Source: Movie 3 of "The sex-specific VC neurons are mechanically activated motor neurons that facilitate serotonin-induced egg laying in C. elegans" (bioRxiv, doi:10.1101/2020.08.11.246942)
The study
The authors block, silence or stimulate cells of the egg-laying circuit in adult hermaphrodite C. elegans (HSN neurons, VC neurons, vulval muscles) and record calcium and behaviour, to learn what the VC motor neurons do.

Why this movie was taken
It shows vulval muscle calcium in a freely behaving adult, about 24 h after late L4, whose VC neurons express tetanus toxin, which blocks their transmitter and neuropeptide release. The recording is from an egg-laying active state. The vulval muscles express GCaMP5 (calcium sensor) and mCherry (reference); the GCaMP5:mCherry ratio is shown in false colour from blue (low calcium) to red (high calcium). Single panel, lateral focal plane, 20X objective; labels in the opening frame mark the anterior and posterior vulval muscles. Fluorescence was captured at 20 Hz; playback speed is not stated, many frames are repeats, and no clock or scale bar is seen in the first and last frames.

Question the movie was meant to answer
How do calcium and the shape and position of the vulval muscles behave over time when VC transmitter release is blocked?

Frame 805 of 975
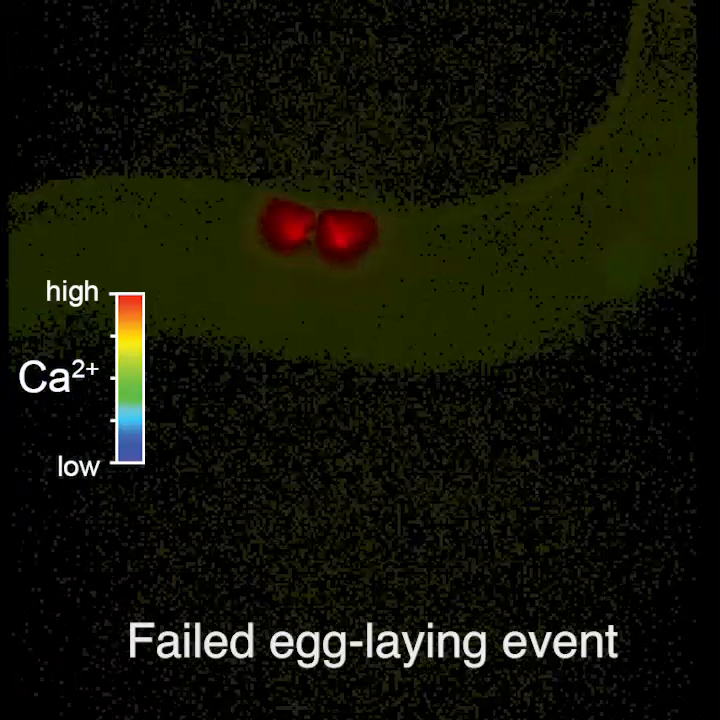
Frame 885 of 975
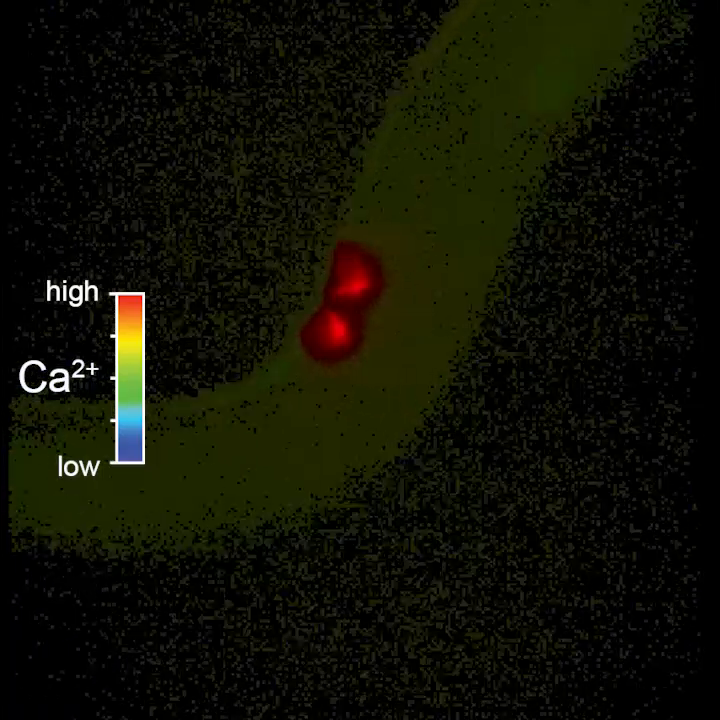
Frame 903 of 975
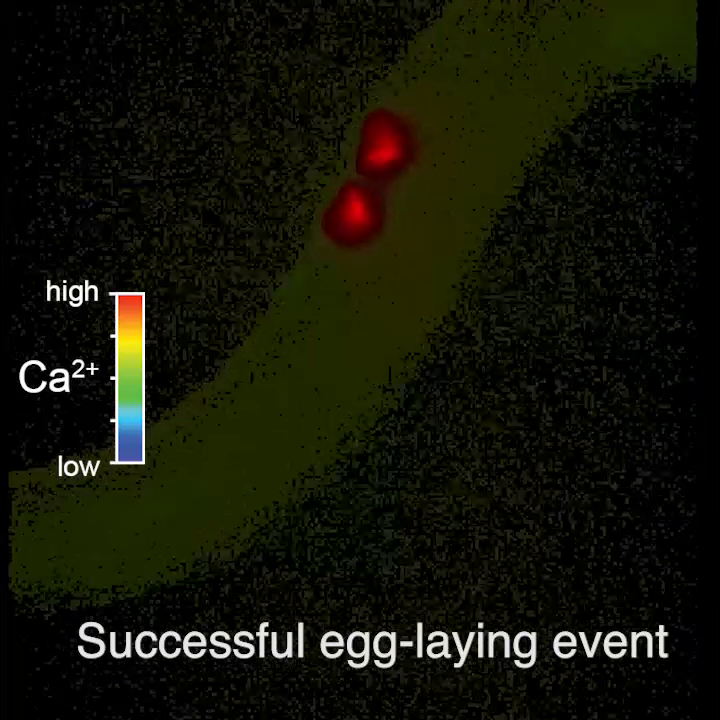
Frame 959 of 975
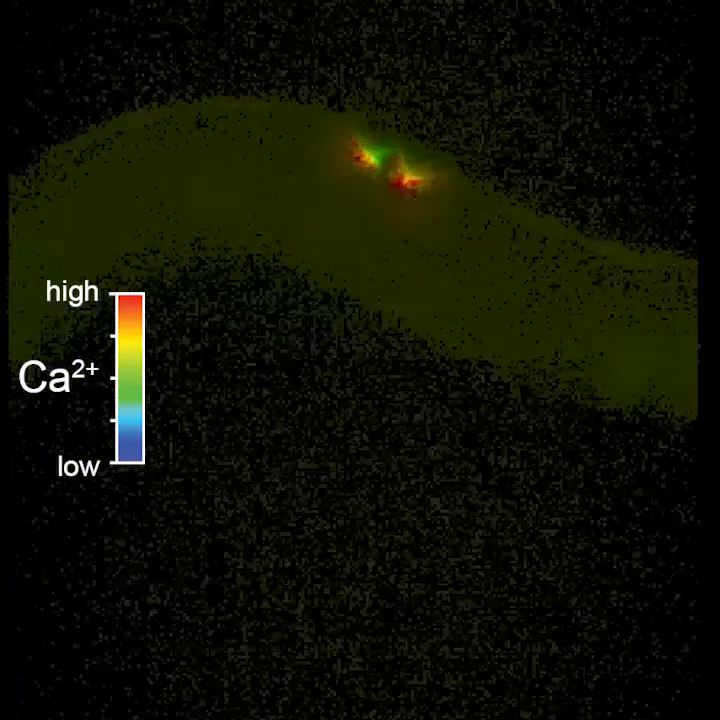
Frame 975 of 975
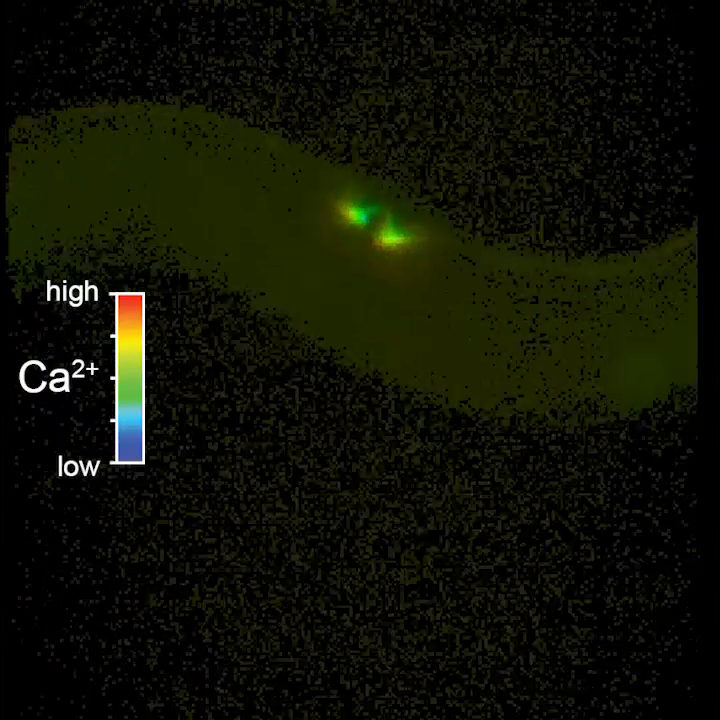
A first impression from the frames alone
The fifth failure runs into the egg-laying success on one calcium plateau, with no visible new rise before opening. Seen: both groups stay at the top of the ratio scale from the failed event into the successful one. The groups part to about one and a half times their resting spacing, and a faint unlabelled body appears at the vulva at about frames 909-919. Established: strong shared transients are normally linked to opening. Inference: without VC release, whether a given excitation opens the vulva may depend on something other than average muscle calcium, such as vm2 force, egg position, lip mechanics or body posture. Failure and success may therefore be two outcomes of one long excitation. The scale's ceiling could hide an extra rise.

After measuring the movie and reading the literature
One long calcium plateau spans failure and success
In one worm whose VC neurons cannot release transmitter, the egg-laying muscles stayed strongly excited from a failed attempt into the only successful one; the vulva opened as the body straightened from a bend, with at most a small extra calcium rise, but what decided success is untested.

What decides whether a strong contraction of the vulval muscles releases an egg was not tested by this movie, and there is one egg in one animal. What can be seen is the timing. The worm's VC neurons cannot release transmitter. It shows four separate excitations, five labelled failures and one success.

The first reader's observation holds. From about frame 797 to 929 both muscle groups stay at the top of the colour scale, through the fifth failure and into the success, with no splice. They part to 80 px at frame 907, against at most 61 px at other times, and a faint egg appears outside at 909. Sharing a plateau is not special to success: failures 3 and 4 do so too.

The scale is clipped, so I used the dim halo around the muscles, which is not. It follows calcium beyond the ceiling in earlier events. Just before parting it rises slightly. Rises at least as large occurred in failures (16 of 23 windows in F1, 7 of 35 in F3/F4), but in none of 36 windows in this plateau. A large new surge is therefore unlikely; a small trigger is not excluded. Across saturated frames without the egg, opening beyond the effect of the bend also followed the halo (r = 0.74), although contraction itself may brighten it.

Posture changed more plainly. In quiet frames muscle spacing follows the body bend (r = 0.94). In the last plateau the groups are squeezed to 43 px in a ventral bend, and part as the bend returns to zero; a second measure from the dorsal outline agrees. The source reports that forced contraction opens the vulva only when neighbouring ventral muscle is relaxed.

Several results speak against posture as the whole answer. Of two such returns with both groups still above the ceiling, one opened and one, with falling calcium, did not. All four excitations began in the relaxed phase, yet three gave no egg. Bend predicts only about 12 px of the change. Failure 3 had comparable values near neutral bend. Egg position, pressure and vm2 force remain possible.

That calcium level does not settle opening is already the source's Figure 5G. The fused failure and success is not in the text read or Figures 4-8. It remains a modest within-animal example, and a lead that posture might act at opening rather than at contraction onset. Unclipped ratios scored for bend phase across the 11 toxin animals would test it.

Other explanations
Not all exclusive.
1. A small calcium rise above the display clip helps trigger opening (about 25%). For: +0.13 exceeds all 36 windows in its own plateau; r = 0.74 above; source Fig. 5C mean calcium peaks at opening. Against: F1, F3/F4 had equal or larger rises without eggs, and the proxy's top value follows opening. Sensor or camera saturation is untested.
2. Egg position, uterine pressure or lip mechanics, perhaps repeated attempts seating the egg (about 35% as contributor). For: large spacing not predicted by bend. The egg is invisible before 909. At high osmolarity, similar stimulated muscle calcium gave half the egg laying.
3. vm2 force or local calcium missed by group averages (about 20% as contributor): not resolvable here.
4. Pure display or splice artefact (about 5%): no splice, and the halo stays high.
5. Two shallow humps of one excitation scored as two events: compatible with the halo and spacing; a matter of naming.

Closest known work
Nearest: source preprint 10.1101/2020.08.11.246942 (opened). Same: calcium decoupled from opening, and posture gating under forced excitation. Left as new: one fused failure-success plateau in a VC-toxin animal, with its bend timing.
PMC5142809, Collins et al. 2016 (opened, passages): egg-laying muscle transients start at about 225 degrees of the bend (180 = ventral relaxation), calcium peaks with egg release; intact VCs. Here opening came earlier, during relaxation, about 106 degrees by linear interpolation between 853 and 945 (inference), so it does not match that phase.
PMC11722301 (opened, passages): pressure separates calcium from egg release; different manipulation.
PMC12633729, PMC6363226, PMC7341117, PMC10081309: search openings only. Collins & Koelle 2013 was not returned by search.

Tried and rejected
First segmentation lost a muscle group at some frames (replaced). First bend script gave nothing (17); second was corrupted by specks (22); cleaned in 26. The ventral-outline bend of +14 at 907 was inflated by the egg: the dorsal outline gives -3 to +9 (39). Total red area was dropped because overlapping groups lower it. Rejected claims: that posture alone, or the proxy alone, separates success from all failures; and that the absence of any extra rise is proved (37, 39).

